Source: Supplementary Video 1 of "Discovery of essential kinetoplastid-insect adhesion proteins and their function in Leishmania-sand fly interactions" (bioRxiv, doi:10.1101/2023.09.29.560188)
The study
The authors study how Leishmania mexicana, a flagellate parasite carried by sand flies, changes from a swimming form (promastigote) to a form attached by its flagellum (haptomonad). They compare proteins of attached and unattached flagella, tag candidates with fluorescent proteins, and test what these do in culture and in sand flies.

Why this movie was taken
It follows one candidate, KIAP3, in a living cell during attachment in culture. KIAP3 is tagged at its N-terminus, at its own gene, with mNeonGreen (green); the grey image is bright field. There is one panel, with other cells in view. Cells had been 12 h in a glass-bottom dish, which was washed before confocal imaging at 28°C and 5% CO2. The film covers about 3 h, played at 500x; its 223 frames imply roughly 50 s per frame (calculated, not stated). No clock is visible in the frames seen. Scale bar 5 µm.

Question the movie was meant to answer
Where is KIAP3 while a cell attaches, does its distribution or brightness change, and what do the flagellum and cell body do?

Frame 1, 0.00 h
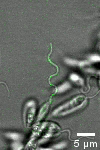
The system is a *Leishmania mexicana* promastigote at, or near, the start of adhesion. Its single flagellum emerges from a pocket at the anterior end of the cell body and contains an axoneme with a paraflagellar rod alongside. In swimming cells, bending waves normally run from tip to base, pulling the cell flagellum-first. In the sand fly, haptomonads anchor to the cuticle lining of the stomodeal valve; other work shows a shortened flagellum that lacks the paraflagellar rod, with a dense, hemidesmosome-like plaque beneath the attached membrane (PMC10195081). Glass stands in for that lining here. The film tests whether KIAP3, made from its own gene, relocates or accumulates as this contact is built.

The central cell still has promastigote form: a slender body, its rear hidden by neighbours, and a flagellum of roughly 20 µm along its curves. KIAP3 is weak and spread along much of that flagellum in uneven patches, with no single dominant focus that would suggest a mature plaque. Neighbouring flagella show little KIAP3, so its level probably varies between cells; other work finds it mainly in haptomonads (PMC13416946), so this cell may already have begun to make it. Faint cell-body signal could be background. The flagellum is sharp along its whole length, so it probably lies close to the glass, but one frame cannot show whether it is beating, paused or already held.

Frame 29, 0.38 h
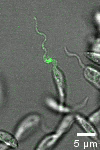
The cell is drawing itself onto a fixed adhesion, and its flagellum slides past that point as it goes. A KIAP3 focus holds the same place on the glass from 0.04 h while neighbouring cells come and go, so it probably marks the first contact, presumably the start of the plaque. Between 0.04 and 0.23 h the flagellum between body and focus shortens from about 9 to 3.6 µm, while the part beyond the focus lengthens from about 10 to 14.5 µm; the whole stays near 18 µm. Nothing is being lost from the tip. In other cultured cells, too, the attachment region appeared to slide along the flagellum once the cell was held (PMC10195081). What pulls the body forward is not visible.

The anterior end closes from about 7 to 3.3 µm by 0.19 h. From about 0.28 h the cell changes tactic: the remaining 3 µm of slack buckles into a tight bend and the anterior end comes to about 2 µm. Beyond the anchor the flagellum changes shape between frames, so it is not held throughout.

KIAP3 at the focus roughly doubles by 0.35 h. Protein may be captured from along the flagellum or newly supplied, though flagellum folded beside the focus adds some of the signal; bleaching could not build it.

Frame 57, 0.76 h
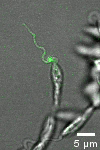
The adhesion is holding rather than growing, while the cell body draws in a little closer. The KIAP3 focus stays at essentially the same spot on the glass as the body pivots and neighbours repeatedly come and go around it, which strengthens the reading of a load-bearing anchor. KIAP3 at the focus is level from about 0.35 h, so rapid recruitment has slowed; its changing shape may reflect rearrangement within the contact.

The anterior end closes from about 2.1 to 1.6 µm from the focus, and the flagellum between them is now folded into a small loop. The earlier sliding has stopped: the part beyond the anchor no longer lengthens, and slack is stored by bending, perhaps before that segment is disassembled or drawn into the pocket.

Beyond the anchor, roughly 14 µm of flagellum remains, with no convincing shortening. It swings aside at 0.42 h, returns, and swings again after 0.64 h, so it is still free to move. KIAP3 persists there in patches, so depletion of the distal flagellum is not clear.

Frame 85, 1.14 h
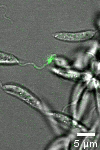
The anchor is now being tested mechanically, and it holds. The KIAP3 focus stays at the same place on the glass while the cell body swings through most of a right angle around it. The posterior end meets neighbours at about 0.88 h, and by 1.05-1.07 h nearby cells converge tail-to-tail there in a rosette-like cluster, which is probably pulling on this cell. From 0.95 h the body often looks short, but at 1.05 h its tail can be followed into the rosette, so it is tilted or hidden by neighbours rather than truly shortened.

The approach has stalled: the anterior end remains about 1.5 µm from the focus, with the slack flagellum still looped between them. The flagellum beyond the anchor measures about 12.5-13.5 µm, little changed; at 1.14 h its tip is lost against a neighbour, so shortening cannot be judged.

KIAP3 looks more elongated at the anchor at 1.14 h but its total there is not raised in that frame. Over the whole interval it is up by about a tenth at most, so pivoting of the flagellum explains the new look better than renewed recruitment.

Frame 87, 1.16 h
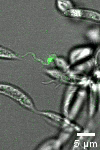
The anchor stays fixed while the flagellum beyond it bends freely, so adhesion still grips only a short stretch. Over about a minute and a half the KIAP3 focus keeps its place on the glass, and the cell body hardly moves, still linked to it by the small proximal loop, where KIAP3 is much fainter. The distal flagellum takes a different wavy shape in each frame. This could be residual beating or passive buckling, because its visible end meets a neighbouring cell that is itself moving.

About 10 µm can be traced beyond the anchor throughout, less than the earlier 14–15 µm, but the tip may overlap that neighbour, so this is not yet evidence of disassembly.

KIAP3 looks patchier at the anchor, then compact and bright by 1.16 h. The elongation at 1.14 h did not last, so it probably reflected flagellar orientation or focus; the net brightness is compatible with more recruitment but lies within this short-term fluctuation.

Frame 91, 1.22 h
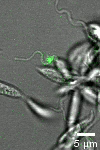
The adhesion keeps its short grip while the flagellum beyond it stays long and mobile. The distal tip is now clear of the neighbouring cell at 1.18, 1.20 and 1.22 h, and about 12-13 µm can be traced past the anchor, so the tip was indeed hidden at 1.16 h. The difference from the earlier 14 µm is too small to establish disassembly. The free end changes shape even without touching that neighbour, which favours residual beating, though flow from moving cells could also bend it.

The KIAP3 focus stays fixed as the rosette rearranges beside it, and the small proximal loop persists. The body now shows as a narrow shape running back toward the rosette, supporting tilt or overlap over true shortening.

KIAP3 is faint in the outermost flagellum at 1.22 h, although that stretch is sharp in bright field. The anchor is less compact and carries about a tenth more KIAP3 than at 1.16 h, which is within its frame-to-frame scatter. Depletion toward the plaque is possible, but not yet shown.

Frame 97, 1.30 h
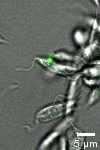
The anchor takes another pull from the rosette and holds. The KIAP3 focus stays at its place on the glass while the attached cell's body pivots by roughly 40°, mostly after 1.24 h, and a neighbouring rosette cell swings up against the contact. The anterior end remains about 1.5–2 µm away. The proximal loop is still visible at 1.28 h, so it probably acts as a flexible tether that lets the body turn without shifting the adhesion.

Beyond the anchor, the flagellum sweeps toward the passing neighbours at 1.27 h and has changed course again by 1.30 h, when it passes under or over the adjacent cell with KIAP3 patches along that stretch. The thread that continues from that cell's end carries no KIAP3 and is probably the neighbour's own flagellum, so the attached cell's length cannot be judged here. Neighbours probably drag the free flagellum, which makes its own beating hard to judge.

KIAP3 at the contact dims for one frame at 1.24 h and is back to its former level from 1.26 h, without a net gain, which suggests a maintained contact.

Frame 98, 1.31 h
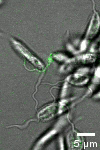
The contact survives another shift in its surroundings: over one frame (about 50 s), the neighbour that lay against it moves away, while the KIAP3 focus keeps its place on the glass. The attached cell's body barely turns, with its anterior end still within about 1–2 µm of the focus, so the anchor does not depend on that neighbour's support.

With the view clearer, KIAP3 traces the free flagellum beyond the anchor. It runs to the end of another cell, passes under it and curls back alongside, with 10–11 µm visible and the tip possibly hidden by that cell. That cell's own long flagellum carries almost no KIAP3, supporting cell-to-cell differences in level. Shortening since 14 µm cannot be judged from this view.

KIAP3 at the focus is less compact and about a quarter dimmer than at 1.30 h. A similar dip at 1.24 h lasted one frame, so this is probably a brief change in focus or orientation rather than loss.

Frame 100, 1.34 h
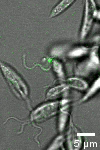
The anchor again works as a pivot. The attached cell's body swings about 45°, nearly all of it by 1.32 h, while the KIAP3 focus stays within about half a micrometre of its place on the glass. The anterior end remains 1–2 µm away, and a faint KIAP3-bearing arc still links it to the focus at 1.32 h. The rosette rearranges at the same time, so its cells probably push or pull the body round.

The neighbour that covered the free flagellum has moved off, and about 12.5–13 µm can now be traced beyond the anchor. Part of it was therefore hidden at 1.31 h, and disassembly has still not been shown. The flagellum changes from a stretched wave to tighter bends without touching a cell, consistent with residual beating, though flow remains possible.

KIAP3 at the focus looks larger and brighter at 1.32 h but compact and dim at 1.34 h, while the outer flagellum dims too. When both fade together, a change in focus is more likely than a transfer of protein into the plaque.

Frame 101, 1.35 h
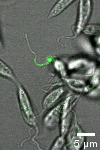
The free flagellum relaxes from tight bends into one broad curve and swings its outer half away from its former position, while the adhesion beneath it stays put. No cell touches this stretch in either frame, so residual beating or flow remains more likely than a direct pull. About 13 µm can still be traced beyond the anchor, so the change is bending, not shortening. The rosette rearranges strongly, yet the attached cell's body turns little and its anterior end stays 1-2 µm from the KIAP3 focus, with a faint KIAP3-bearing arc between them.

KIAP3 at the focus looks brighter and rounder, and the free flagellum nearest the anchor brightens with it, whereas the outermost 4-5 µm carries little. If KIAP3 were simply draining into the plaque, the adjacent flagellum should not brighten; protein may be gathering toward the contact, but a flagellum now lying closer to the focal plane would look the same. One frame cannot separate these.

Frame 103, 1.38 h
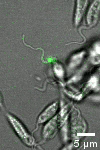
The adhesion holds while the free flagellum goes from one broad curve back to several tighter bends. About 13 µm can still be traced beyond the KIAP3 focus, so bending again explains the change without shortening. No cell touches this stretch, which keeps residual beating or flow as the likely causes; the tip moves less than 1 µm while the middle re-bends.

The rosette rearranges again, but the attached cell's anterior end stays about 2 µm from the focus. At 1.36 h its body is clearly outlined, roughly 7 µm long with its rear at the rosette's hub, then looks shorter and brighter by 1.38 h. Such a quick reversal favours tilting of the body over remodelling.

KIAP3 in the flagellum just beyond the anchor has dimmed, so its brightening at 1.35 h was probably orientation or focus, not protein gathering. The focus broadens at 1.36 h, and KIAP3 is now easier to see between it and the anterior end. This could mean the contact is spreading toward the cell body, but the folded loop tilting into focus would look similar.

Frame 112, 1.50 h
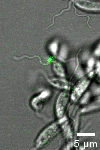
The attached cell's body is now in sharper focus, and its anterior part is compact and ovoid. From 1.41 h its internal granules are visible, so it lies fairly flat, with a broad part about 5–6 µm long. Its rear passes behind a rosette cell, and a thin posterior strand, probably its tail, runs toward the hub at 1.49 h. The body's true length is therefore hidden and rounding is not shown.

The adhesion keeps its grip as the body pivots modestly and the rosette reshuffles. Between 1.42 and 1.50 h the free flagellum sweeps back and forth through roughly 70°, re-bending without a clear direct pull. It measures about 13 µm at 1.42 h but 11–11.7 µm in three postures from 1.46 to 1.50 h. This is the first sign of shortening that does not depend on an obstructed view, though a tip bent out of the plane could still contribute.

KIAP3 stays concentrated at the anchor at about the level held since 0.4 h, with a weaker patch repeatedly present toward the anterior end, which favours a real KIAP3-bearing link there. The focus looks smaller at 1.50 h, but one frame does not show loss.

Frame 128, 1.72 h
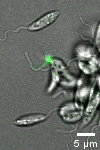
The body closes onto its anchor and the plaque gains KIAP3 again. By 1.57–1.62 h the anterior end lies at the edge of the focus, within about 1 µm, and the proximal loop is hardly resolved. The slack has probably been folded tighter, drawn into the pocket or shortened; other work describes membrane fusion in such loops (PMC10195081), which this movie cannot resolve.

KIAP3 at the contact has been broadly level since 0.4 h, rises from about 1.5 h, and is roughly a quarter higher by 1.6–1.7 h, over a broader area. The gain lasts across many frames and remains when the proximal link is counted with the focus, so it is not just the loop merging into the spot. It points to renewed recruitment as the contact matures.

With neighbours clear between 1.57 and 1.65 h, the attached cell is teardrop-shaped, with a broad anterior part and a long tail, about 10–11 µm in all. When it lay clear at 0.76 h it measured about 12.5 µm, so any shortening of the body is modest. By 1.72 h other cells overlap it again.

Beyond the anchor the flagellum re-bends repeatedly and now measures about 11 µm at 1.55 h and 10 µm at 1.7 h, continuing its slow decline. KIAP3 lights its whole length at 1.61 h yet mostly the inner part at 1.72 h.

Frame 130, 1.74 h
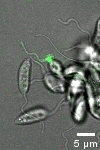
The contact behaves as a settled anchor: neighbours are exchanged around it within about 100 s, yet the KIAP3 focus keeps its place on the glass. With the overlapping cells gone by 1.74 h, the attached cell again shows a broad anterior part of about 5 µm tapering toward the rosette, which supports the teardrop shape. Its anterior end is about 1 µm from the focus after a modest pivot, so the closer approach has persisted and little slack flagellum remains visible between them.

Beyond the anchor, about 10 µm can be traced, in line with the slow decline. This flagellum flips into tighter waves on the other side of its former course. A neighbour's flagellum crosses its path at 1.73 h, so contact may have pushed it, as well as residual beating. Faint KIAP3 reaches close to the tip at 1.74 h, so the dim outer part at 1.72 h was not lasting depletion. The neighbouring flagella lack a comparable focus.

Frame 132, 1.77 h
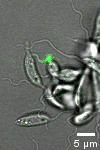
The adhesion again serves as a fixed pivot. The KIAP3 focus stays in place on the glass while the attached cell's body turns by roughly 15-20°, mostly by 1.76 h. The rosette reorganises around its tail at the same time, so neighbours probably push or pull the rear. The anterior end stays within about 1 µm of the focus and no slack loop is evident, so the closer coupling now withstands turning.

Beyond the anchor, the flagellum's outer half folds back toward the cell at 1.76 h, while the inner bends largely persist. By 1.77 h an unattached neighbour's posterior end and a rosette flagellum cross the outer part, so contact may hold or deflect it there. About 10 µm can be followed at 1.76 h; the tip is ambiguous afterwards, so further shortening cannot be claimed.

KIAP3 remains strongest at the contact, with a weaker stretch on the adjoining free flagellum. The focus is brighter at 1.77 h than at 1.74 h. One frame proves little alone, but the level is at least as high as at 1.6–1.7 h, so the earlier gain has been kept.

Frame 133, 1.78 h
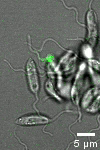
The adhesion keeps its grip while the cells around it reshuffle within one frame interval. The KIAP3 focus stays at the same place on the glass as an adjacent rosette cell swings up beside the attached cell. The attached body's anterior end stays within about 1 µm of the focus. Its rear is now overlapped by that neighbour and crossing flagella, so its narrower look does not show remodelling.

The unattached neighbour has backed 2-3 µm away from the free flagellum, which still extends in much the same direction, with its outer part straighter. That cell was therefore not needed to hold it. The neighbour's own flagellum emerges from its far end, so only its posterior had been touching.

About 10 µm can be traced beyond the anchor, but a rosette flagellum still meets this path, leaving the tip uncertain. KIAP3 remains weaker along the inner free flagellum. The focus looks slightly broader without a gain in brightness over this one interval, which fits a contact holding its new level.

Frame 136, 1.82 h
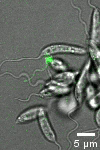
The adhesion again acts as a pivot. The KIAP3 focus keeps its place on the glass while the attached cell's body turns by about 45-50°, progressively over roughly 2.5 minutes, as the rosette reshuffles. The anterior end stays within about 1 µm. Only some 5 µm of body is distinct at 1.82 h; its rear is probably tilted or hidden.

The free flagellum swings to the other side of its former course, mostly in the last frame interval. A rosette cell swings in beside the anchor by 1.81 h and its flagellum then occupies the vacated space, so deflection is likely, with residual beating possible. That neighbour's flagellum shows no comparable KIAP3 despite its closeness.

KIAP3 patches reach the tip at 1.80 and 1.82 h, giving about 9.5 µm beyond the anchor in two different postures. Set against 13 µm around 1.4 h, 11 µm at 1.55 h and 10 µm at 1.7 h, this makes slow shortening likely, though out-of-plane bending could contribute. KIAP3 at the contact is steady, at the higher level reached since about 1.6 h.

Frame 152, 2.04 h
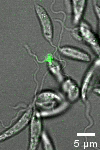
The attached cell is now coupled almost directly to its anchor. Its anterior end lies at the edge of the KIAP3 focus, within about 1 µm, with no slack loop visible, while the focus keeps its place on the glass. The body turns by only about 30-35° overall as the rosette is extensively rebuilt. At 1.97-2.00 h its tail runs toward the rosette as a long, thin taper, so the body totals roughly 10-12 µm (the end may overlap neighbours). It has therefore not rounded up; neighbours may be pulling the tail straight.

The free flagellum swings back and forth about the anchor, including at 1.93 h with no cell touching it, so it remains flexible. Several postures give about 8-9 µm beyond the focus, further supporting slow shortening from roughly 13 µm; at 2.04 h a crossing flagellum makes the tip ambiguous. Because no slack collects on the body's side, sliding back past the anchor would have to feed length into the pocket, so disassembly is the simpler explanation.

KIAP3 at the contact is steady at about a third above its 0.4-1.0 h level, while its distal signal fluctuates. The plaque holds what it has gained.

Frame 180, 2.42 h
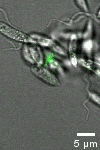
The attached cell now sits against its anchor, and the free flagellum beyond it is shorter. At 2.16 h the KIAP3 focus covers the anterior tip of the body, with no flagellum resolved between them. The free flagellum is about 8 µm at 2.05 and 2.15 h; at 2.23 h, with no neighbour covering it, it is a small hook of about 6.6 µm, and a similar length shows at 2.31 h. This strengthens the case for slow shortening, though an upward-curling tip could hide some length. The longer thread at 2.30 h loses KIAP3 beyond its inner part and probably continues as a neighbour's flagellum. Disassembly fits best, since no slack appears between body and anchor, but length drawn into the pocket would look the same.

The focus holds its place as the body pivots by roughly 15-20° to 2.16 h, and as rosette cells crowd over it by 2.35 h. The shorter-looking body at 2.42 h is partly hidden or tilted, so it does not show rounding. KIAP3 looks rounder around 2.2 h and broader by 2.42 h, with no drop in total; the brief dimming at 2.34-2.35 h comes as a cell lies over the contact.

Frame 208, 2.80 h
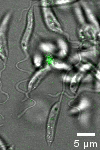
The attached cell now looks close to haptomonad-like attachment: its anterior end abuts the KIAP3 focus, and little flagellum can be seen beyond it. At 2.49 h the free flagellum is a KIAP3-bearing hook of about 5-6 µm, and at 2.68 h only about 4 µm is traceable. None is resolved at 2.73 or 2.80 h, but neighbours crowd the contact, so complete loss is not shown. The decline across separate clear views makes shortening more convincing. Disassembly is a likely cause, though some length could curl upward or slide past the anchor.

The focus keeps its place on the glass as the rosette is repeatedly rebuilt and cells bring their tails close to it. The attached body stays on the same side, bright and blurred at its rear, so it is probably tilted and its shape cannot be judged.

KIAP3 is now essentially confined to a focus about 2 µm across. It shows no clear gain in brightness as the free flagellum shrinks, so the plaque appears to retain KIAP3. Its diffuse look at 2.42 h was temporary, not loss.

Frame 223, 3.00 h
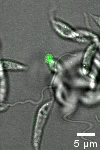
The cell is now anchored through a very short flagellum, close to haptomonad-like attachment. The flagellum had not vanished at 2.80 h: a KIAP3-bearing stub reappears at 2.89, 2.93 and 2.97 h, reaching only about 3-4 µm from the focus. At 2.89 h a thread continues past it with little KIAP3, so it is probably a neighbour's flagellum. By 3.00 h no free part is resolved even though the outer side of the contact is clear, but a stub folded under the body or out of focus is possible. Against the original 14 µm, this makes marked shortening convincing. Disassembly is the likeliest cause but is not itself seen; in other cultured cells the axoneme and paraflagellar rod shorten along with the attached flagellum (PMC10195081).

KIAP3 remains concentrated in a focus abutting the anterior end, which stays put as the body pivots roughly 30° and the rosette is rebuilt. At 3.00 h the focus reaches toward the body but is no brighter than at 2.9-2.97 h, so KIAP3 at the contact has essentially levelled off. The body alternates between a bright, short outline (2.81 and 2.92 h) and a compact one about 5-6 µm long (2.89 h), with its rear merging into the rosette. It may be tilting up off the glass, as mature haptomonad-like cells do (PMC10195081), but rounding remains unproven.

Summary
A *Leishmania* promastigote anchors by part of its flagellum, pulls its body up to that point, then shortens the flagellum beyond it. At 0.00 h the flagellum is about 20 µm long with weak, patchy KIAP3. A KIAP3 focus is fixed on the glass from 0.04 h. By 0.23 h the flagellum has slid past it: the part between body and focus falls from about 9 to 3.6 µm while the part beyond grows from about 10 to 14.5 µm, with little change in the whole. The remaining slack then buckles into a loop. From about 0.4 to 1.4 h the adhesion acts as a pivot: neighbours reshuffle and the body turns, yet the focus stays put. The free flagellum still bends (1.22, 1.38 h).

By 1.6 h the loop is hardly resolved and the anterior end abuts the focus. The free flagellum shortens from about 13 µm at 1.4 h to 10 µm at 1.7 h, 8 µm at 2.1 h, 5 µm at 2.5 h and 3–4 µm by 2.9 h, roughly 6 µm per hour. This is haptomonad-like attachment, although rounding of the body is unproven.

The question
The movie answers most of this. KIAP3 starts along the flagellum (0.00 h), gathers at the contact (0.04–0.38 h) and ends almost confined to a focus at the anterior end (3.00 h). Its amount there rises in two steps: it roughly doubles by 0.35 h, stays nearly level until about 1.5 h, then climbs to about a third above that level by 1.8–2.0 h and holds. The brightest spots reach the display limit, so the gain may be underestimated; single-frame dips reflect focus or overlying cells. The flagellum first slides, then folds, then its free part shortens; disassembly is likely, but length drawn into the pocket is not excluded. The body moves to the anchor and pivots; neighbours obscure its final shape. KIAP3's timing and place fit a plaque component, as later work places it (PMC13416946); one tagged cell cannot show that it is required, though that work reports that KIAP1–3 are essential for adhesion.

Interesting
1. *The cell travels along its own anchored flagellum.* Early approach is mostly sliding through a fixed contact. The geometry is measured against the focus itself, so stage drift cannot explain it; the force is unknown. Sliding of the attachment region has been described in such cells (PMC10195081). Image at video rate with a marked axoneme and surface beads, to tell whether membrane, axoneme or both move past the contact.

2. *The second KIAP3 rise comes as the body docks and shortening speeds up.* All three fall around 1.4–1.8 h, so docking may mature the plaque, or plaque maturation may trigger disassembly. The timing is fairly certain; causality is a guess from one cell. Track KIAP3 with axoneme and paraflagellar rod markers in many cells, and deplete KIAP3 after the first contact has formed, since cells lacking it from the start are not expected to attach.

3. *Neighbours' flagella carry little KIAP3, even beside the anchor.* KIAP3 is mainly made in haptomonads (PMC13416946), so this cell had probably begun to change before or as it touched. The difference is fairly clear; its meaning is uncertain. Confirm that all cells carry the tag, then follow many from before contact and test whether initial KIAP3 predicts attachment.

